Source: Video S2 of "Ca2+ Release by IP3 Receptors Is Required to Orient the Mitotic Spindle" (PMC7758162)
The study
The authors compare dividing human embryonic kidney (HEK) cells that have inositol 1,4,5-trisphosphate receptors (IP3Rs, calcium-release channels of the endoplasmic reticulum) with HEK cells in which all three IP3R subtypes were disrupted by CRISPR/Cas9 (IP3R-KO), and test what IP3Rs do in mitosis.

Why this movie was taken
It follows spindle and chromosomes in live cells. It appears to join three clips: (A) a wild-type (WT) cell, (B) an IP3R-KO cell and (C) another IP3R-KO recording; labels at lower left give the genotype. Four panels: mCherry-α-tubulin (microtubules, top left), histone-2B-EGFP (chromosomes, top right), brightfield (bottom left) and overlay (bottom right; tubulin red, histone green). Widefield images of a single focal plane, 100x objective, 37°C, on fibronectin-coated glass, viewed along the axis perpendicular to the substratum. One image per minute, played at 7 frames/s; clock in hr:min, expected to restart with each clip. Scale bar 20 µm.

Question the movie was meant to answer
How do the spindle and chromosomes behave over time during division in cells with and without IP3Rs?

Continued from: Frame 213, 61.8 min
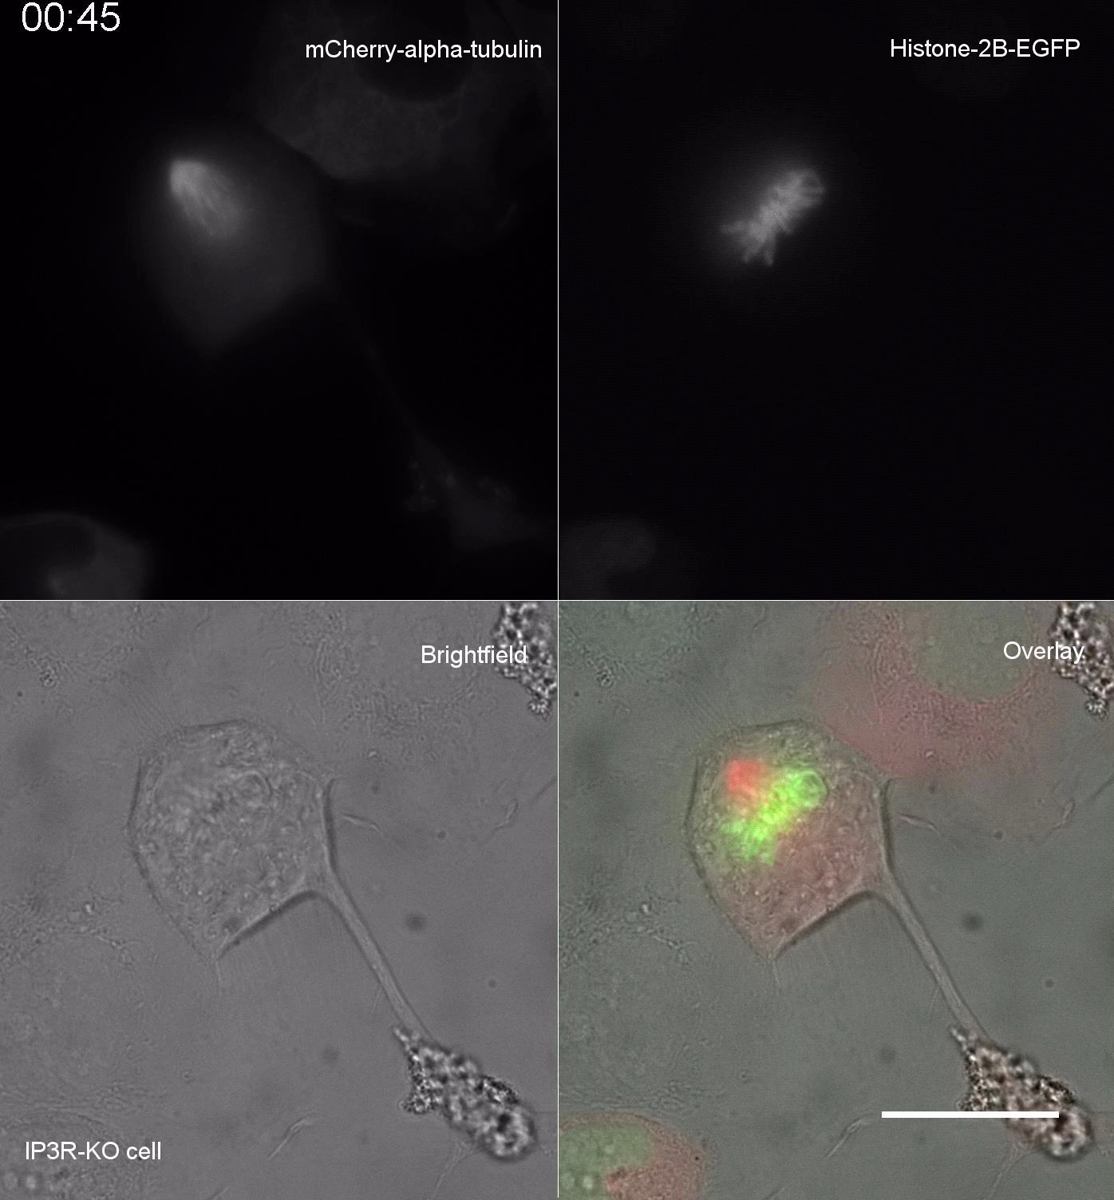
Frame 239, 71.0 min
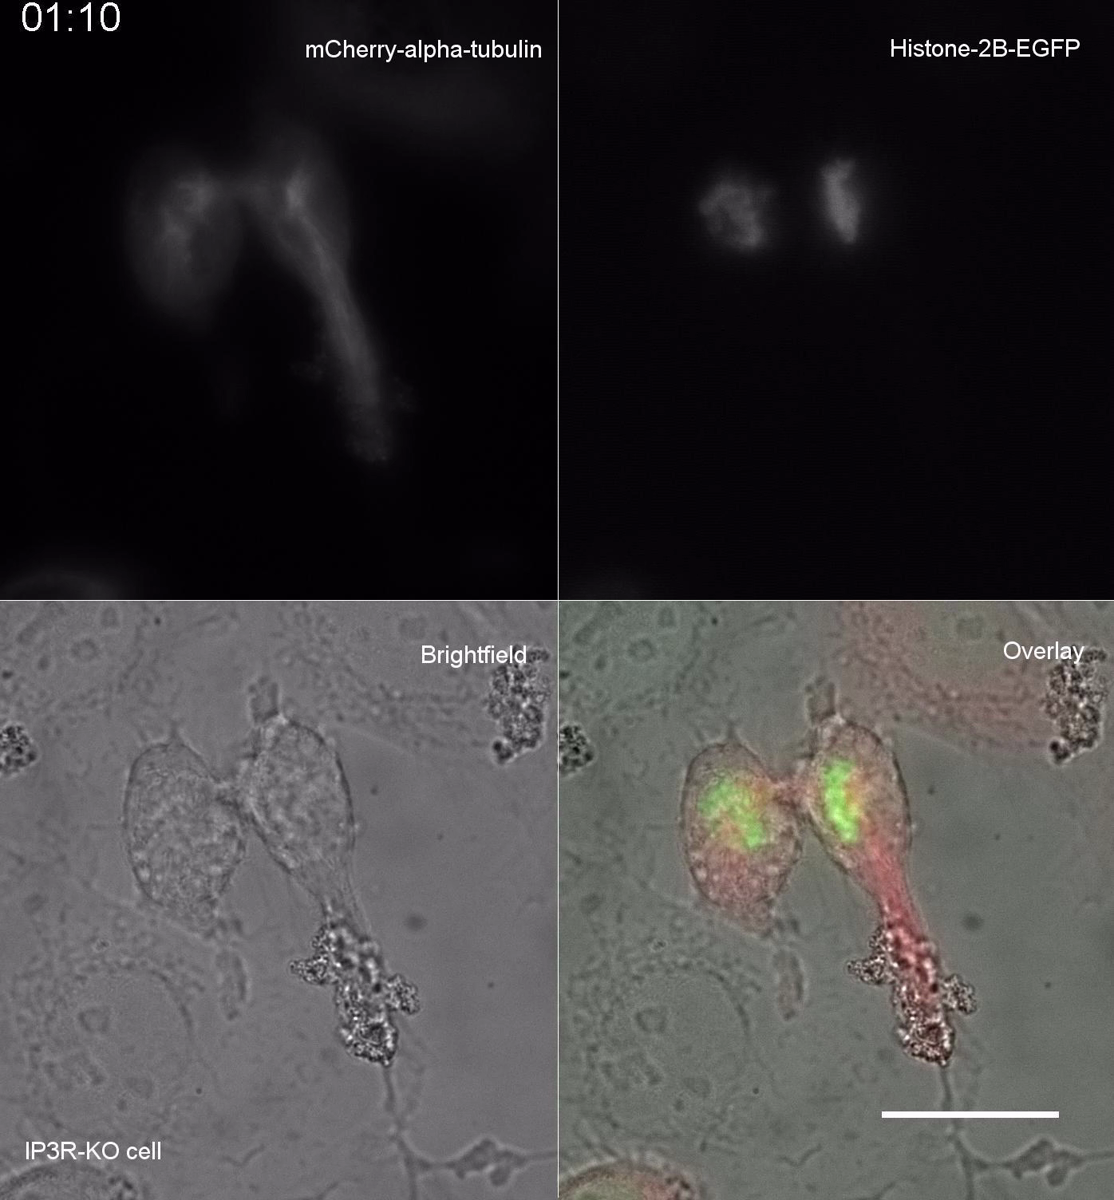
The IP3R-KO cell separates its chromosomes along a tilted axis, then brings both daughters back toward the substratum. Only one pole has been distinct throughout metaphase since 00:45, so the tilt is sustained. At 00:58-00:59 the plate becomes a broad, rounded patch, but the wild-type plate did the same for a couple of minutes as its anaphase began, so this look alone need not mean a greater tilt. Anaphase is under way by 01:00, and at 01:01 two chromatid sets are 9-10 µm apart, one sharp and the other faint and blurred, whereas both wild-type sets were in focus at this stage. The spindle has also turned roughly 50° within the plane since 00:54.

Cytokinesis is well advanced by 01:06, with a narrow bridge containing tubulin. The daughter with the fainter set has a bright refractile edge, so it probably sits higher, but by 01:10 both sets are visible at similar brightness. That daughter keeps the shortening retraction tail, which fills with tubulin as interphase microtubules probably regrow and its adhesion may pull the daughter down.

Anaphase came 36-40 minutes after alignment, against roughly 27-31 in wild type, too small a difference to interpret from two cells. With no obvious laggards, the defect here looks like orientation, not segregation.

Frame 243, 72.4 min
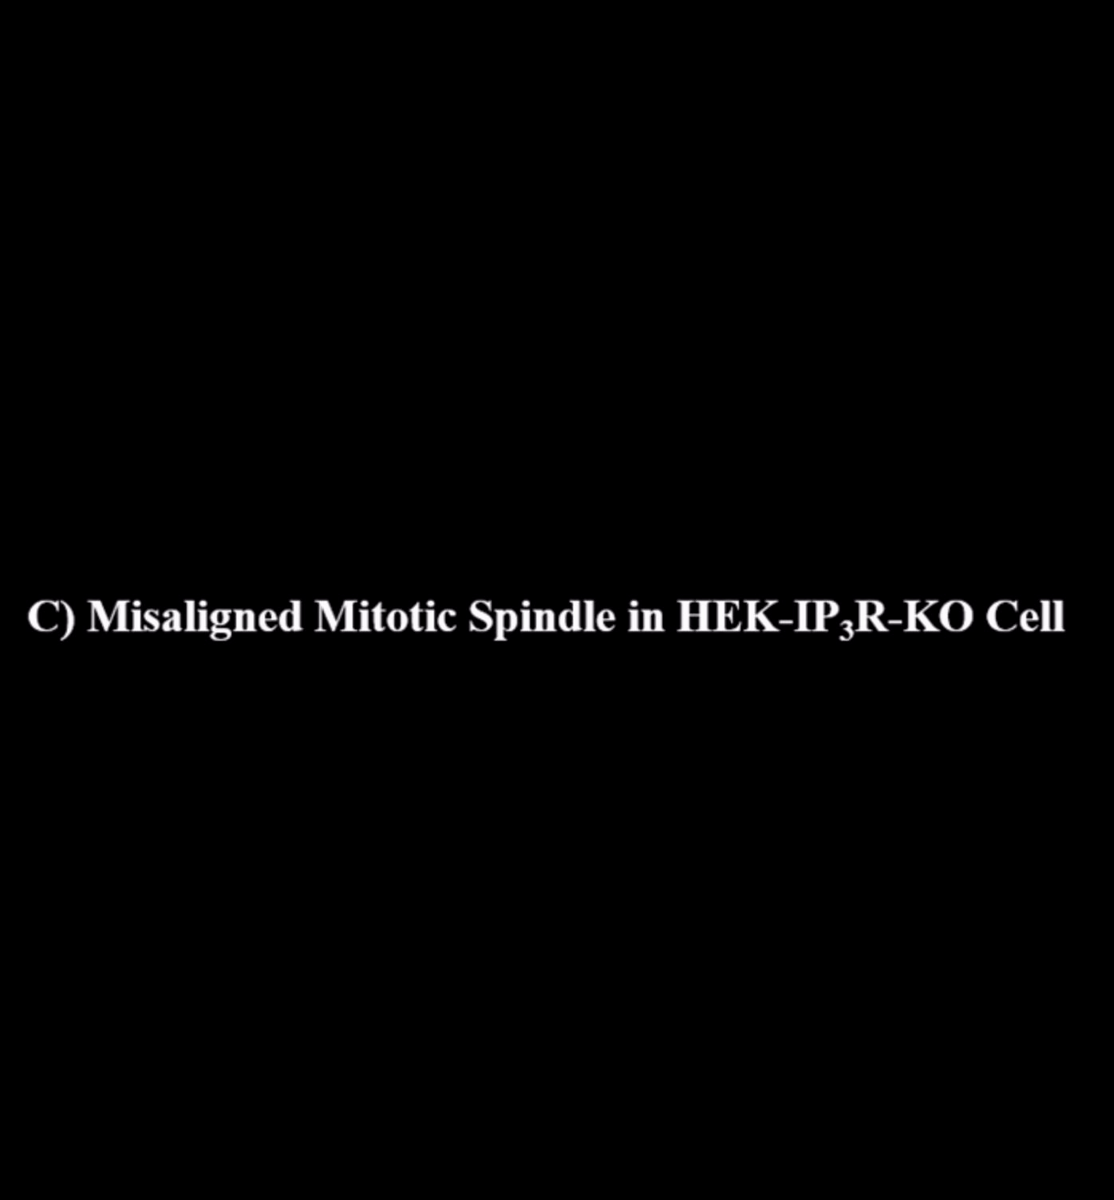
No cell is shown here. The first IP3R-KO recording ends at about 01:10, with its daughters still joined by a tubulin-containing bridge and their chromatin still condensed, so abscission and nuclear rebuilding go unseen. The next images show a separate IP3R-KO recording.

The title calls its spindle misaligned, which is the authors' classification and does not say which geometry failed. Spindle position depends on a balance of pulling forces, generally from cortical dynein acting on astral microtubules, and on cell shape and adhesion. An imbalance could tilt the spindle out of the substratum plane, hiding one pole or chromatid set, or shift it toward one side of the cell. Chromosomes that fail to congress would be a different fault, in kinetochore attachment.

A second tilted or displaced spindle would make chance in the first cell less likely, but a clip chosen to show misalignment cannot say how common it is. If the chromosomes still align and separate, positioning would again look more affected than segregation.

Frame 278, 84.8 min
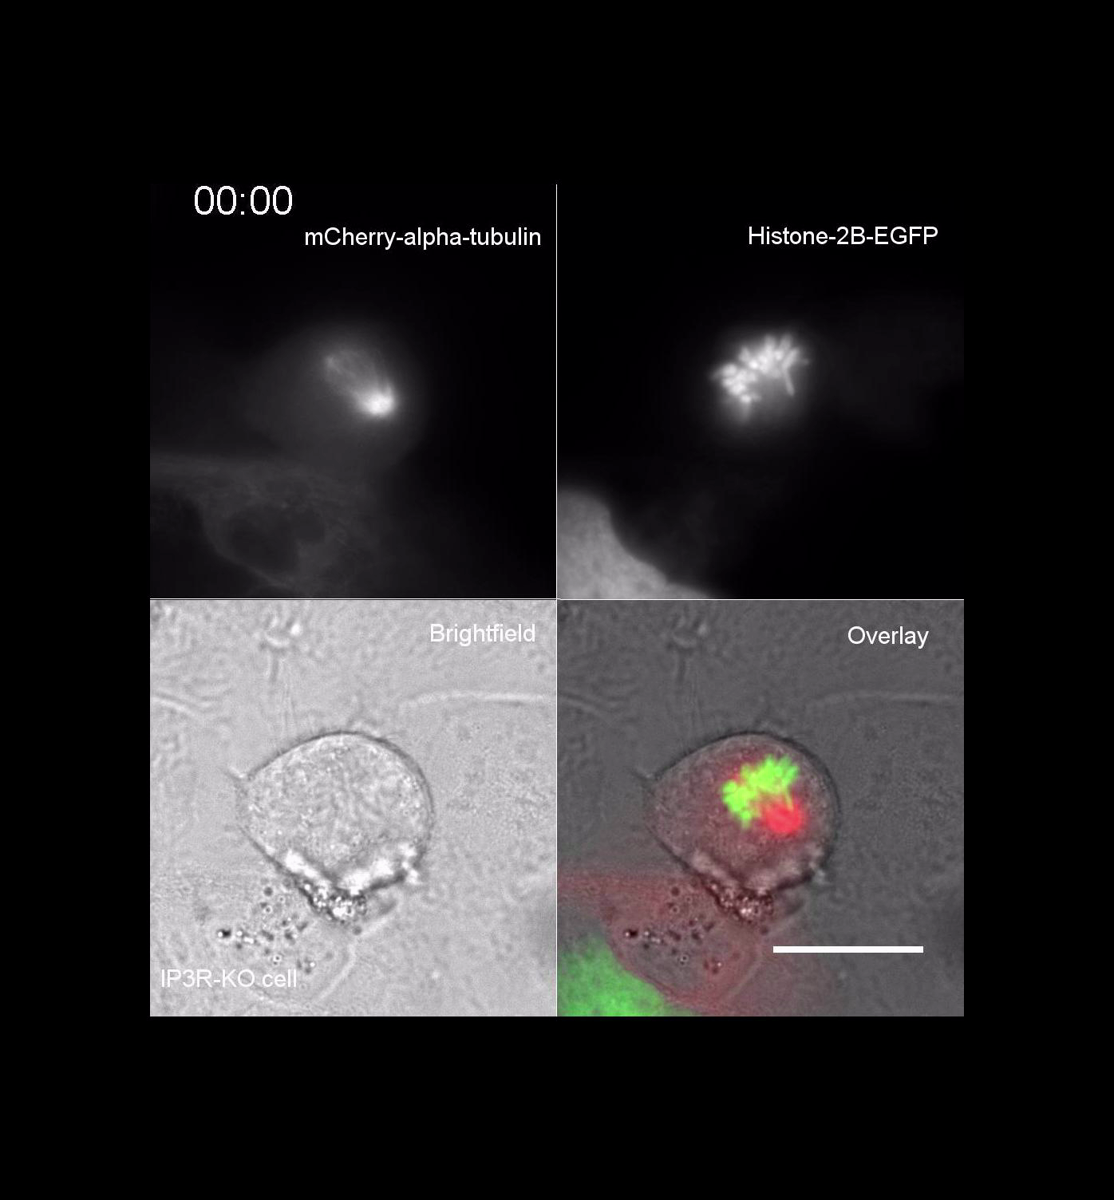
This second IP3R-KO cell is in prometaphase with a two-ended spindle that is already tilted and off-centre. mCherry-α-tubulin shows one bright, sharp pole, while the opposite end, about 8-9 µm away, is faint and spread out, so it probably lies at another height. Losing IP3Rs has again not prevented spindle assembly.

The spindle sits about 3-4 µm from the cell's middle, and one end of the chromosome band comes within roughly 2 µm of the cell edge. Unequal dynein pull on astral microtubules could cause both faults, but neither dynein nor the astral microtubules can be seen.

Histone-2B-labelled chromosomes form a loose, ragged band with arms splayed outward. This fits incomplete alignment, though an oblique view would also broaden a plate. No distant stragglers are visible.

Unlike the first knockout cell at its start, this one has largely rounded up, giving its spindle room to tilt. Whether the tilt persists into anaphase cannot be judged from one time point.

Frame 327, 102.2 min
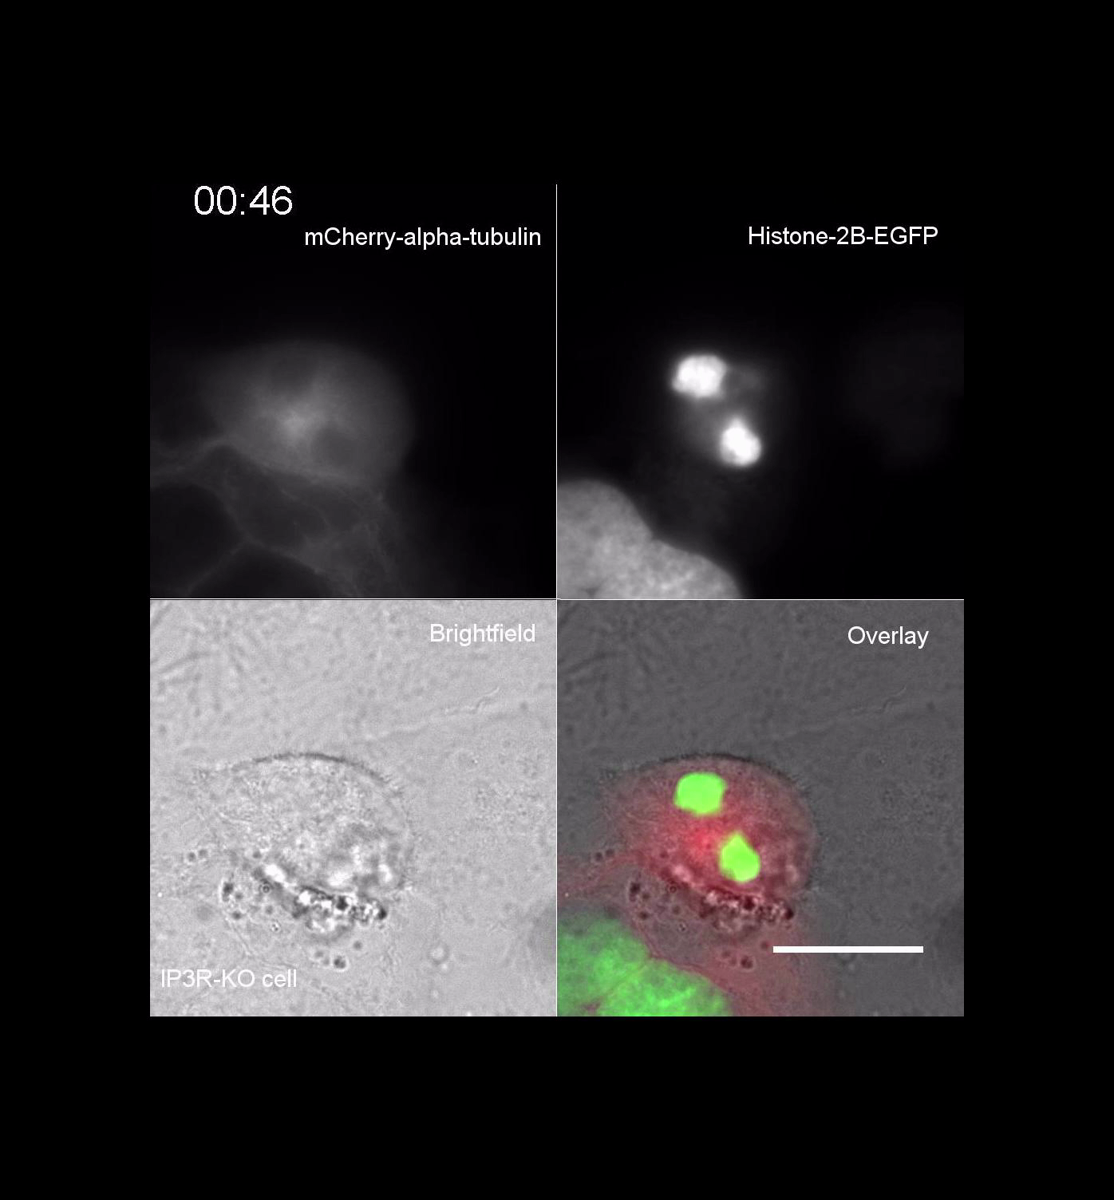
The second IP3R-KO spindle tips until it is nearly perpendicular to the substratum, so the cell probably begins anaphase along the viewing axis. From 00:08 only one mCherry-α-tubulin pole is distinct, and by 00:23 the histone-2B-labelled chromosomes form a round patch 10-11 µm across, as expected of a plate seen face-on. The patch is now near the cell's middle, so the earlier displacement was transient while the tilt persisted. Dynein pull that fails to level the spindle could explain this.

Between about 00:25 and 00:34 the patch compacts and bends into a crescent around the tubulin focus. This fits one chromatid set drawn onto the pole in view, its sister set lying out of focus. From 00:35 the crescent opens into two lobes, about 6 µm apart at 00:38 and nearly 10 µm at 00:46, and a fainter third patch of chromatin appears beside one of them. The lobes could instead be sister sets moving apart. Against that, tubulin stays concentrated in one aster-like focus, and the streak running from it at 00:35-00:38 crosses the lobes' axis, whereas midzone bundles would run along it. No furrow forms between the lobes as the cell starts to spread.

Equal segregation is therefore unproven, but this second cell again shows a sustained tilt.

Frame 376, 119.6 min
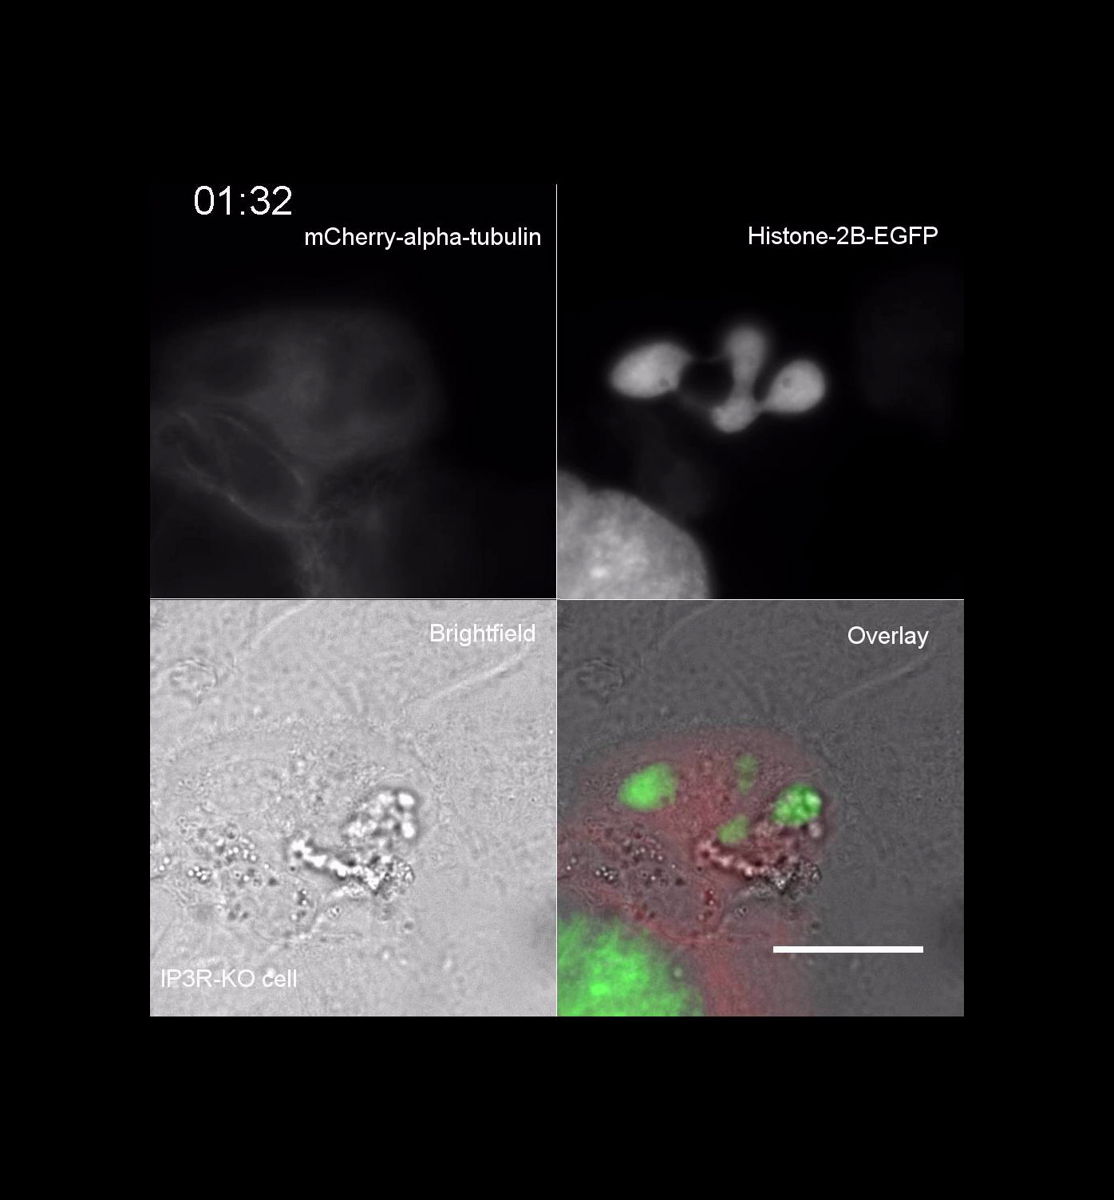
The second IP3R-KO cell returns toward interphase and spreads as one undivided outline, with no furrow visible across it. From 00:46 to 01:32 the histone-2B-labelled chromatin smooths and dims and tubulin is excluded from its larger lobes, consistent with decondensation and nuclear reassembly. The blurred piece becomes a third lobe, and a fourth appears by 01:24, joined to the others by thin necks. The wild-type daughters' nuclei also became lobed, so lobing alone is not a knockout trait.

The lobes are parts of one connected mass: a faint arc links them at 00:53 and an almost complete ring at 01:01. The tubulin focus sits at the edge of the ring's opening, 3-4 µm from its centre. One daughter's chromatin wrapped around its spindle pole and seen obliquely from that pole would look this way. In other human cells, segregated chromosomes bend around poles that accumulate too much NuMA, a spindle-pole protein (PMC12669695), but NuMA is not labelled here. The other daughter would then lie at another height. The faint histone haze nearby is probably not it, because the haze overlies a neighbour's interphase nucleus and a similar signal was there before the chromosomes separated.

Alternatively, chromatin bridges and failed cytokinesis left one multilobed cell. A single focal plane cannot decide.

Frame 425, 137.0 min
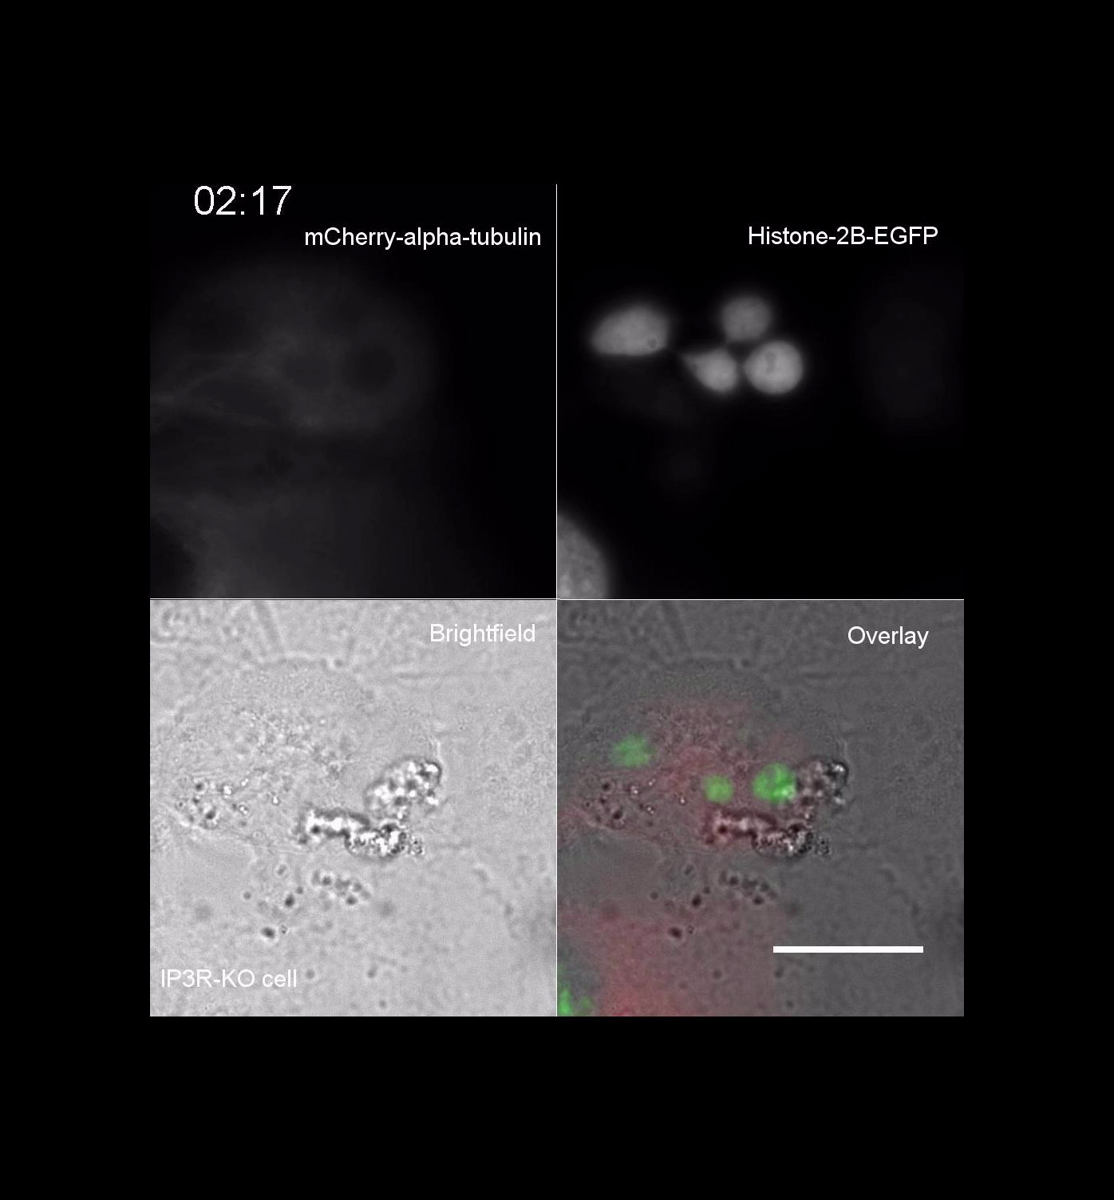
The second IP3R-KO cell stays in interphase while its lobed nucleus resolves into four rounded bodies, about 6-10 µm across. From 01:32 to 01:55 the necks joining the histone-2B-labelled lobes thin, and that to the upper lobe is no longer clear. By 02:17 the lower lobe has moved beside the right one but still tapers toward the largest, probably along a chromatin thread. mCherry-α-tubulin is excluded from several of the bodies, as expected of enclosed nuclei. Microtubules or actin may help draw the lobes apart, though joins outside the focal plane could remain.

The cell spreads a broad lamella as one outline, and no furrow divides it. The evidence on its division conflicts. The four bodies together cover about 150-160 µm², close to one wild-type daughter nucleus (about 140 µm² at 01:21) and well short of two, which fits one daughter's chromatin, although area is not DNA content. Yet the first knockout's daughters shared focus within about 10 minutes, and here no second daughter nucleus has emerged about 100 minutes after anaphase probably began, as expected if cytokinesis failed and the nucleus fragmented. A daughter still at another height cannot be excluded. Whether the earlier tilt caused any of this is unknown.

